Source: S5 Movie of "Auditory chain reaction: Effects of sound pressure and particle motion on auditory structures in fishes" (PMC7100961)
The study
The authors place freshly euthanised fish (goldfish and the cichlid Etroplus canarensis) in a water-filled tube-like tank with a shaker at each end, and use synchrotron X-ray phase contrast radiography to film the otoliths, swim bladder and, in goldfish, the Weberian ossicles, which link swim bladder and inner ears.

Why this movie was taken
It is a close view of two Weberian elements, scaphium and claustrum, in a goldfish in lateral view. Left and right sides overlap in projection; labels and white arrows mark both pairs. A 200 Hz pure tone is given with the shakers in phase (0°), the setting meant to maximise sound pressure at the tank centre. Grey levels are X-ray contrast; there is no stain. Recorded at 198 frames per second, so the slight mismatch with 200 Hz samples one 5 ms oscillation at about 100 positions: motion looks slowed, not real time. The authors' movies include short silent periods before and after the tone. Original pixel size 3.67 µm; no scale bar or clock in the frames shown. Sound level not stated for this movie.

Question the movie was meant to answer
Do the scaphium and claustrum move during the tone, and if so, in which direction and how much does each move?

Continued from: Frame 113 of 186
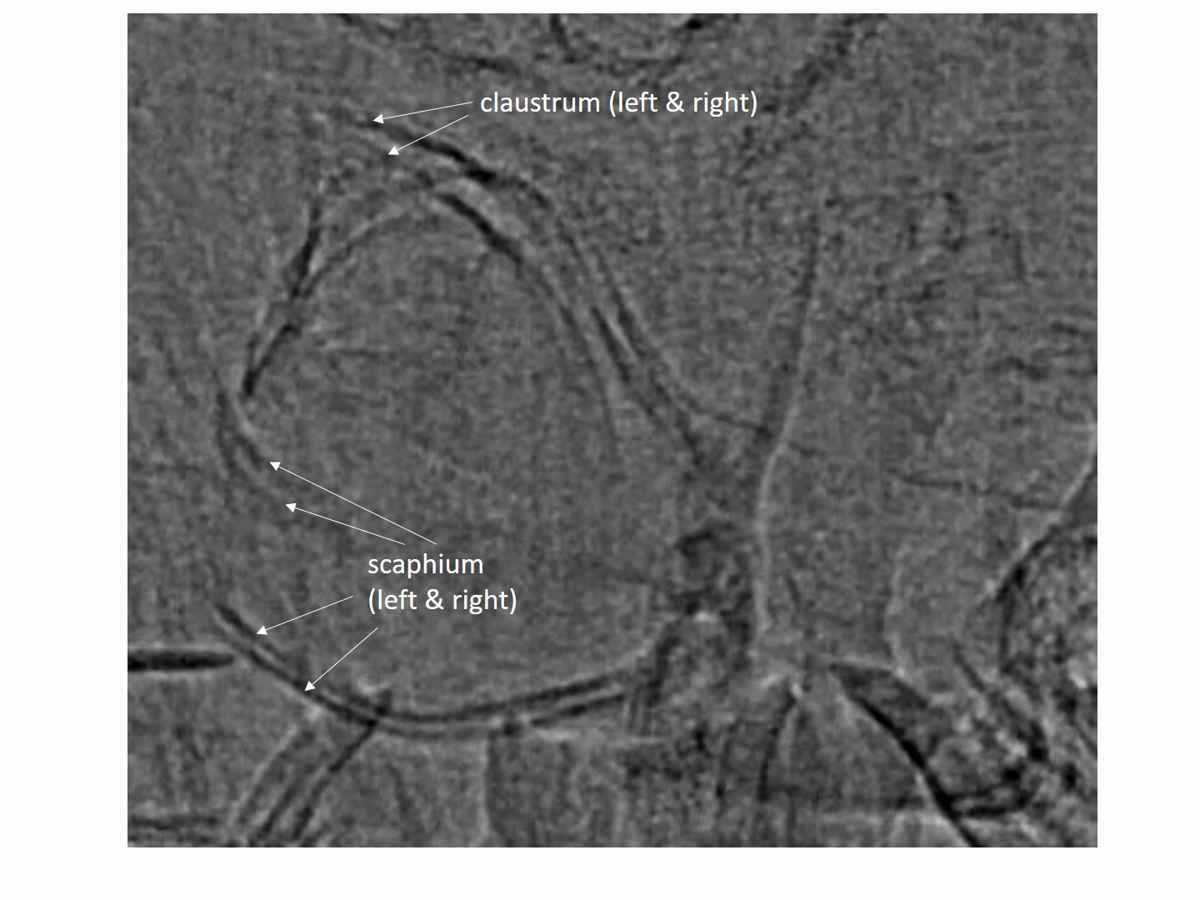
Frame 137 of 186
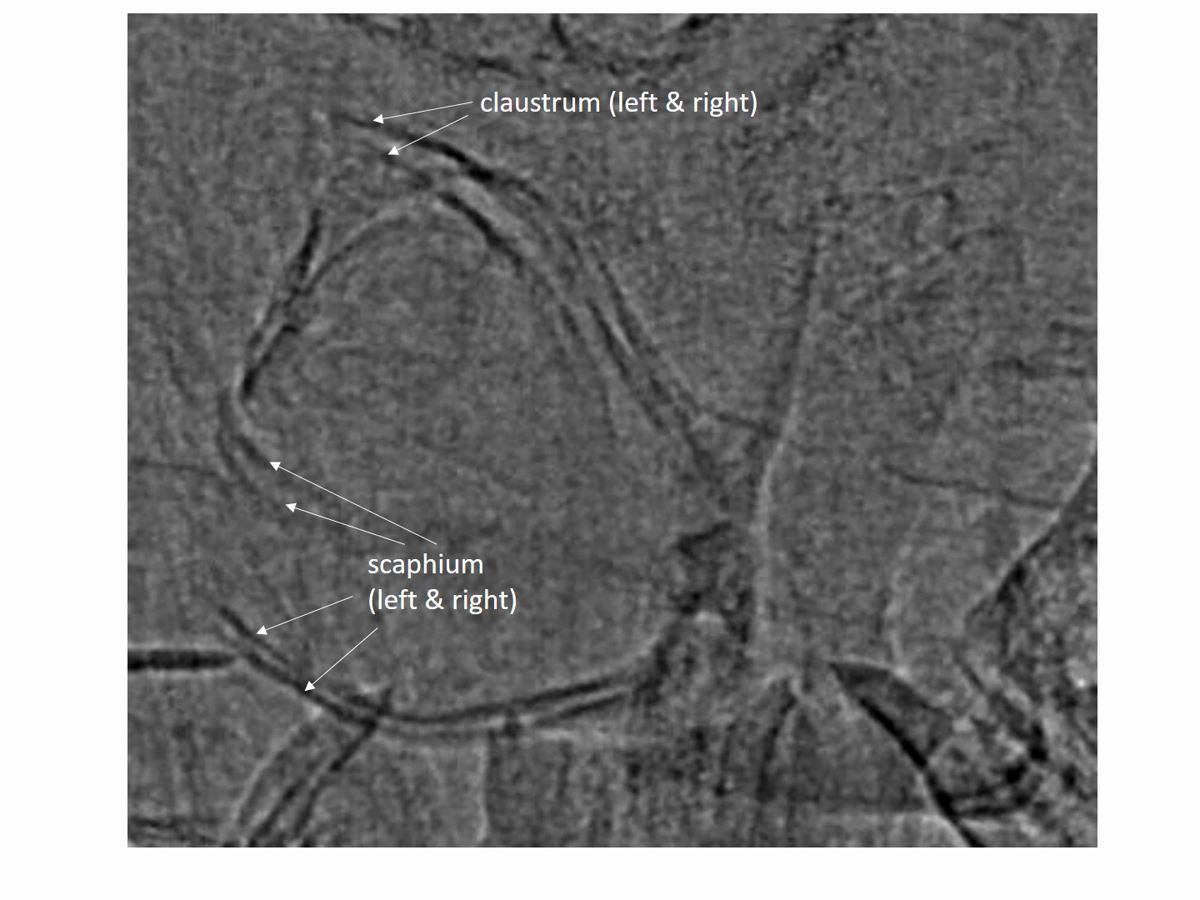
The scaphia continue their steady swing for about one and a half apparent cycles, lowest near frame 124 and highest near 116 and 132. At frame 137 they are sinking through mid-swing toward the next low point.

The left and right bones work as a pair. Their lower contours rise and fall at the same phase and by nearly the same amount, and near the joint the gap between them stays within the scatter seen at rest. Both sides of the chain are therefore driven alike, as a pressure-driven swim bladder lying on the midline would do. In side view, equal shifts of the two contours mean equal dorsoventral motion. They cannot show whether the scaphia also move toward and away from each other. The claustral arches again shift only slightly, about as much as the tissue around them.

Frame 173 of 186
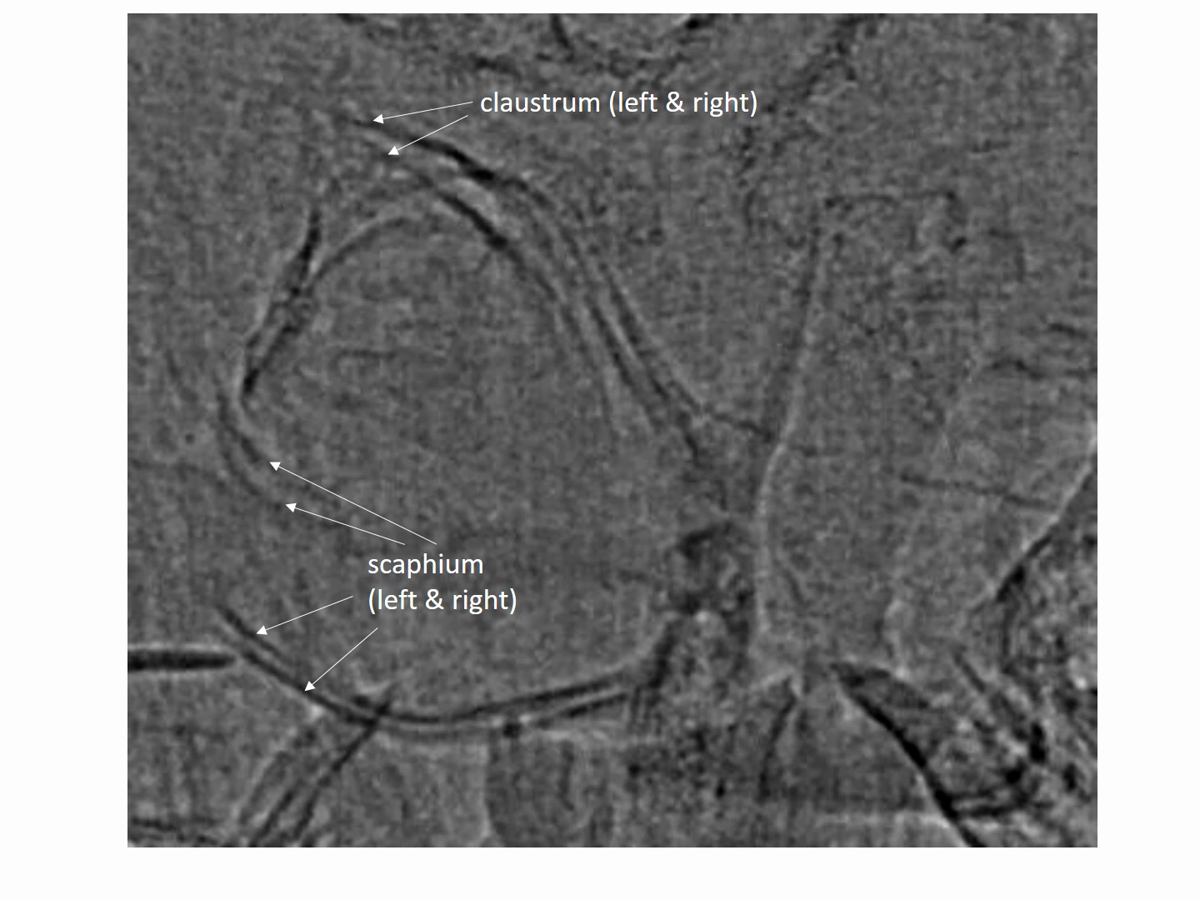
The scaphium is still swinging at full size late in the movie, with lows near frames 140, 155 and 170, and at frame 173 it is rising back through mid-swing. Its posture in this frame resembles rest only because of that timing.

The response has not tired or drifted. The excursion is as large in these cycles as in the first ones, and the swing stays centred on the original resting position. In a dead fish nothing active can be correcting it, so the ligaments and joints probably act as springs that return the bone each cycle without slippage or lasting strain. If each apparent cycle stands for about 100 real ones, the chain has by now gone through nearly a thousand cycles in this way. The spacing of the left and right contours stays as it was at rest. The claustral limbs change in sharpness, but the claustrum as a whole still moves little more than its surroundings.

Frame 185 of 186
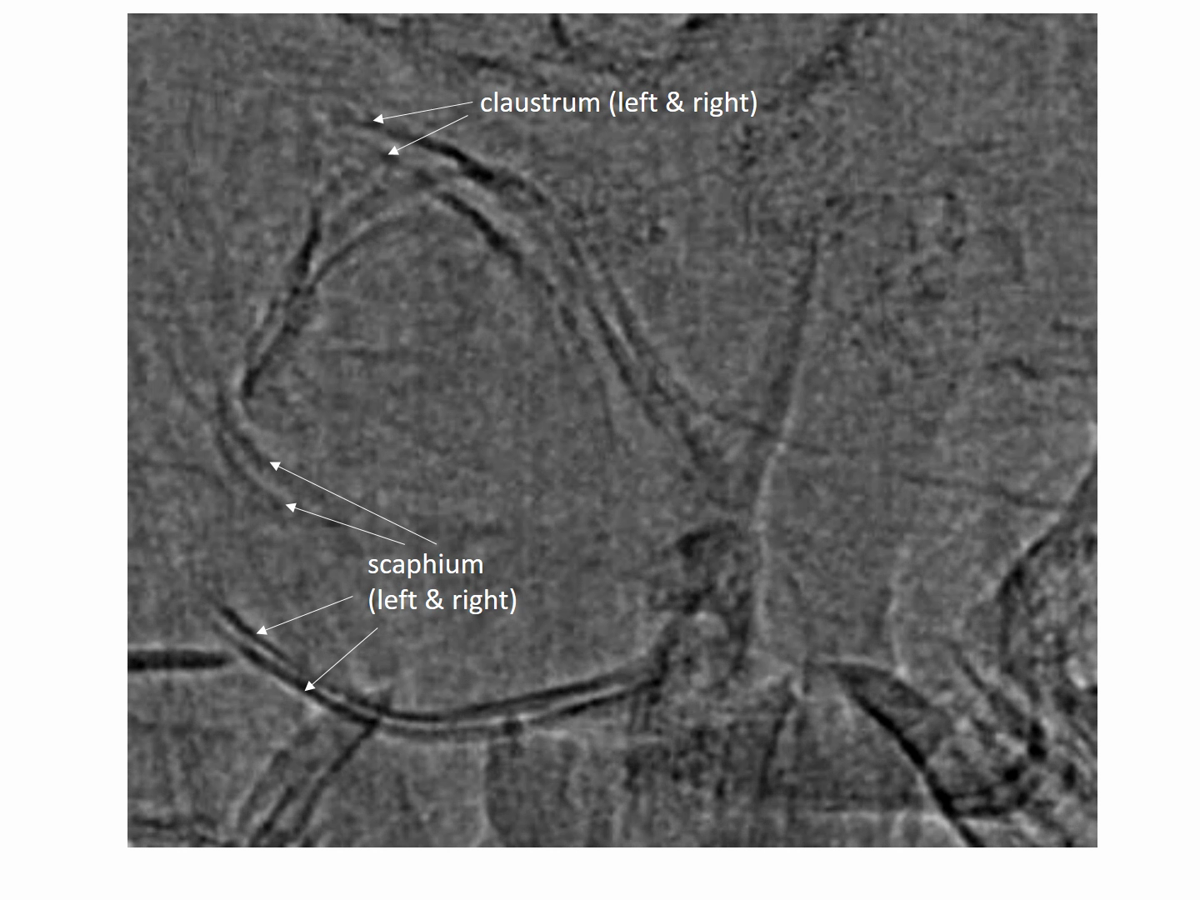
The tone ends in this interval and the scaphium comes to rest. It rises once more to its highest position at frame 177, is back near its resting level at frame 178, and stays there through frame 185. The claustrum keeps its place throughout.

No ringing can be followed after the stop. New images in this movie seem to be about eight camera frames apart, roughly 40 ms, so any free vibration died away within about eight cycles of the tone. That points to a well-damped chain, loaded by fluid and held by ligaments, which follows the sound only while it is driven. Against the surrounding tissue the scaphium also ends where it began, to within measurement scatter, so the tone left no lasting shift in the joints. More evenly parallel lower contours in the last frames simply show the bone standing still.

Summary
From other work on otophysan fishes, pressure makes the swim bladder pulsate, and the Weberian chain passes this to the scaphia, which displace fluid toward the inner ears [PMC10946729]. Here the scaphium rests until frame 25, is moving by frame 27, swings dorsoventrally for about ten regular apparent cycles, and is back at rest by frame 178. The claustrum stays almost still. The fish is freshly dead, so this is passive mechanics.

Each apparent cycle takes about 15 shown frames, not the 100 expected from consecutive camera frames. About one shown frame in five is a repeat, and the others seem to be about every eighth camera frame. If so, the tone lasted about 5 s, or roughly 1,000 real cycles. Frames 51, 75, 113, 137 and 173 all fall near mid-swing, which is why each resembles rest. Frames 1–15 and 185 show true rest.

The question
Largely answered for this view. The scaphium moves during the tone, ventrally and dorsally by similar amounts around its resting position. Its full travel is about 2% of the length of its lower contour; I give no micrometres because the enlargement is unknown. Left and right scaphia move in step and nearly equally. All labelled parts of the bone move by similar amounts, so this is not a simple hinge at the posterior joint in the picture plane. The claustral arches shift in step, but by less than a fifth as much. After the common shift of the field is removed, at most about 7% of the scaphium's motion remains, and nearby skull keeps a similar remainder. The claustrum is thus nearly stationary, though one side view would miss side-to-side motion.

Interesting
1. The swing is as large in the last apparent cycle as in the first, centred on rest, and over within about eight real cycles of the tone's end. The chain is probably elastic and well damped. I am sure of the stability, less of the cause. Recording the stop at a much higher frame rate, and cutting individual ligaments, would test it.

2. A bony strip behind and below the scaphium, probably intercalarium or tripus, moves in phase with it, while the tissue directly beneath shifts only about a tenth as far. This suggests drive through the chain. In the authors' companion movie of a cichlid, which lacks Weberian ossicles, the swim bladder wall moves clearly with the shakers in phase and hardly at all in antiphase, so pressure is the likely source. Confidence is moderate to high; antiphase driving or a deflated swim bladder in this same goldfish view would settle it.

3. The dorsoventral shift seen here may be one face of an oblique swing. In the companion dorsal movie of a goldfish, the labelled scaphium and its counterpart on the other side move along the left-right axis in opposite directions. Rocking of the concave bones about a roughly lengthwise axis would explain both views. Confidence is moderate, because the dorsal motion is small and overlapped by other bones. Time-resolved tomography of the scaphia would decide.

